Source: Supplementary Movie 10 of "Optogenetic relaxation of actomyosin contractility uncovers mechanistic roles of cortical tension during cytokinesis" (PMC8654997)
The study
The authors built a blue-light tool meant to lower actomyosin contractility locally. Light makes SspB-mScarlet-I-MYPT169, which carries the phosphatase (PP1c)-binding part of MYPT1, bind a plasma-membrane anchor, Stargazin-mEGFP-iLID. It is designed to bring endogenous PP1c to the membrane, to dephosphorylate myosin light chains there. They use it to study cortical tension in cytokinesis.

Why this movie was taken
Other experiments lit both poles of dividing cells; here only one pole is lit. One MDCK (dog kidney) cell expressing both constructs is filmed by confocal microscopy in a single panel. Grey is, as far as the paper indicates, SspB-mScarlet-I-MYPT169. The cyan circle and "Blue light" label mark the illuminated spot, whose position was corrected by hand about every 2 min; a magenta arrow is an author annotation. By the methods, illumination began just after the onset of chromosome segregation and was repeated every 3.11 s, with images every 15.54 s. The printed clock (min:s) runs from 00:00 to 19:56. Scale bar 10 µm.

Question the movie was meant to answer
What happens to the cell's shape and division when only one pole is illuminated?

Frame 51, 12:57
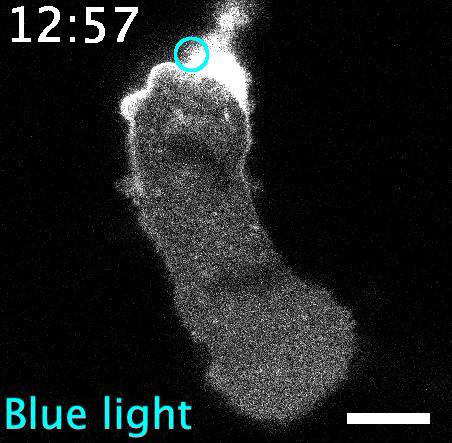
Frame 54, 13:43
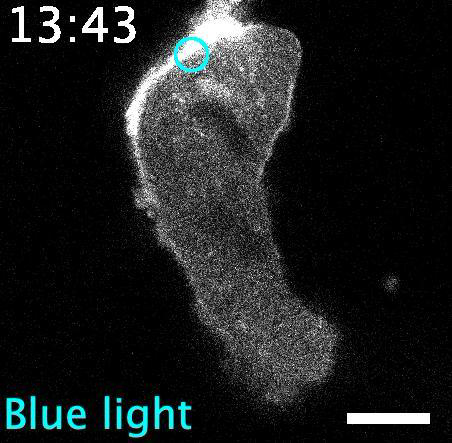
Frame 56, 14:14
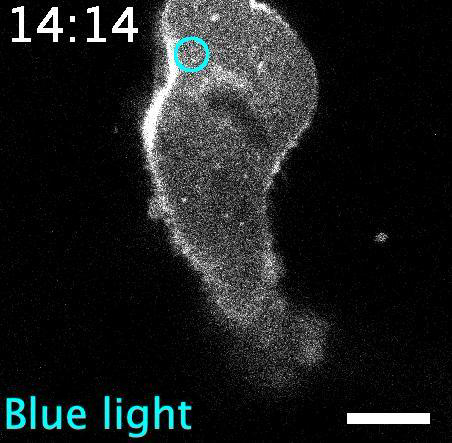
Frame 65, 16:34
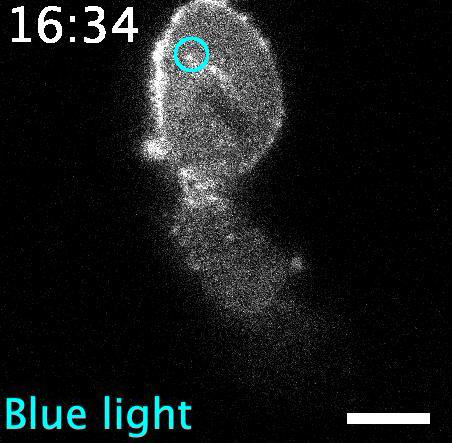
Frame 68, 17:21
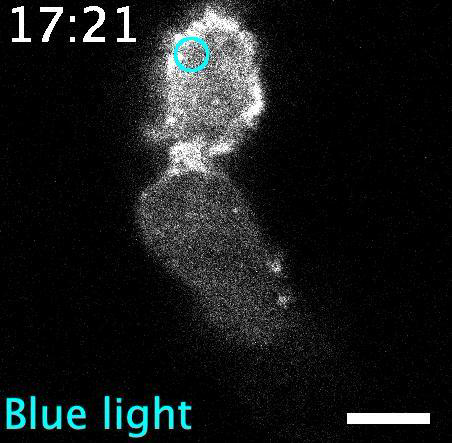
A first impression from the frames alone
Both chromosome sets are carried into the lit half, and the neck then narrows on the far side of where they were last seen. Seen: by 14:14 the fainter unlit-side mass has passed the waist, and both dark bands lie in the lit half about 8–10 µm apart until about 14:45. The fainter one then fades, and a neck about 5 µm wide forms beyond its last position by 15:47. Inference: a one-sided change in polar mechanics might cause missegregation by bulk flow, even when anaphase chromosome separation itself was normal. One daughter would then be binucleate and the other anucleate. The fading also leaves room for the mass slipping back through the neck before it narrowed.

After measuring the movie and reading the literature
Both chromosome sets swing into one cell half
In this one dividing cell with one end lit, both chromosome sets were carried into the lit half twice and were back on either side of the waist after the first time; the authors already report such swings, and the movie does not show that division ended with a two-nucleus and a no-nucleus cell.

What cannot be shown comes first. Permanent missegregation needs a closed neck with both chromosome masses on one side and nuclei re-formed; the movie ends with the neck open and has no chromosome marker. It is seen in 0 of 1 cell.

The sweep itself is real. Chromosomes appear as dark bands. The band of the unlit half moves steadily from y = 301 px at 12:41 to 173 px at 14:30, while the lit-side band stays ahead; they close from 17.2 to 8.6 µm. It is level with the waist at 13:12-13:28, and from 13:59 lies beyond every waist position measured between 12:25 and 14:30. The waist also jumps about 8 µm the other way at that time, so not all of the crossing is chromosome motion. The band then weakens from about 50% contrast to 27-30%, while its partner in the same plane keeps 45-47%. By 14:45 it is a vague trough, so the first reader's end time is slightly late.

The 5 µm neck is real too, but it is no fixed division plane. It climbs from y = 270 to 151 by frame 70, passing the second mass's last clear position. In-plane area of the lit half falls from 563 to 167 µm² while the other half rises from 106 to 393 µm². This suits a returning flow, but focus change contributes and no band was found in the lower lobe. The two are not separated.

The best evidence against permanence is the same cell earlier. At 08:17 both bands were in the lit half; at 12:25 they were astride the waist again. They were out of view in between. So 1 of 2 excursions reversed and the other is unresolved.

The source paper reports the event. It defines 'large oscillation (both chromosomes enter one daughter cell)', cites this movie, and prints this cell with arrows. Its bars give about 3 of 11 single-pole cells, 1 of 9 lit controls, 0 of 10 dark and 0 of 13 both-pole. By Fisher test 3/11 against 1/9 gives p = 0.59, so light as the cause is not strongly established by these counts. The experiment was meant to reproduce earlier one-pole perturbations. In Movie 9, 0 of 3 cells showed such a swing by eye. Among other papers opened, the nearest is PMC5230765, where anillin mutants have oscillating furrows and end with two nuclei in one cell.

Only the outcome after 14:14 is unreported, and this movie leaves it open. Cause and carrier (softening, bulk flow) are inferred. A far-red histone marker with z-stacks until nuclei re-form would settle it.

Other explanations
1. Permanent missegregation, binucleate plus anucleate daughters (seen in 0 of 1 cell). Needed tests: closure of the neck with both masses on one side, and nuclei re-formed; neither can be run on this movie. For: both bands in the lit half to 14:30, then a 5 µm neck. Against: neck open at 19:56, neck moves past the band's last position, first excursion reversed, late area shift to the unlit half. About 0.12.
2. The second mass returned to the unlit half by the end. For: the neck passes its last position by f64, area shifts down. Against: no band is seen in the lower lobe in f66-78, and the dark-patch test there is uninformative because lobe edges alone give 38-61%. About 0.45.
3. Focus or tilt explains the fading and part of the neck change. For: the unlit lobe looks blurred from f56 and the lit lobe from about f71. Against: an edge-sharpness measure normalised to lobe brightness showed no clear drop in the lower lobe (0.11-0.18 throughout), so the blur is a visual judgement. It cannot explain the smooth band travel over f50-57. About 0.6 as contributor.
4. The second dark zone is not chromosomes. Against: continuous from a clear anaphase plate at f49 to f56. About 0.1 for f53-57, much higher from f58.

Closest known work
PMC8654997 (source, opened): nearest; the same cell and event, named and counted. Left over: only the outcome after 14:14, which this movie does not resolve.
PMC5230765 (opened): anillin phosphosite mutants have oscillating furrows and then fail 'to generate a single cell with two nuclei'. Same: oscillation with abnormal nuclear outcome. Differs: ring defect and regression.
PMC3325936 (opened): anillin depletion gives cortical oscillation from lateral ring instability, then regression.
PMC9683116 (opened): states that anillin loss gives ring oscillation and failure.
PMC9928585 (opened by word search): one-sided cortical actin changes alter daughter size; oscillation appears nowhere in it.
PMC6784142 (opened by word search): review; no passage on chromosomes moving between daughters found.
Sedzinski et al. 2011 (not opened, not found in the collection): according to the source, one-pole ablation or actin drug causes shape oscillations, and this experiment was meant to reproduce it.
PMC2922642 (lead from memory): not in the open collection, so untested.

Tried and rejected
Following the second band past f57 by smoothing, averaging and local contrast: only a broad dim zone near y 195 in f58-60. Finding a band in the lower lobe after f65: edge falloff alone gives 38-61%, test void. Edge sharpness as a focus test: no clear drop, does not confirm the blur seen by eye. Automated bands in Movie 9: too many spurious minima. The first waist measure clipped widths above 19.4 µm, so it was repeated with a chord method; it agrees within about 12 px in f28-38 and f49-57, and differs by 12.5 px at f27. Duplicate frames: none.

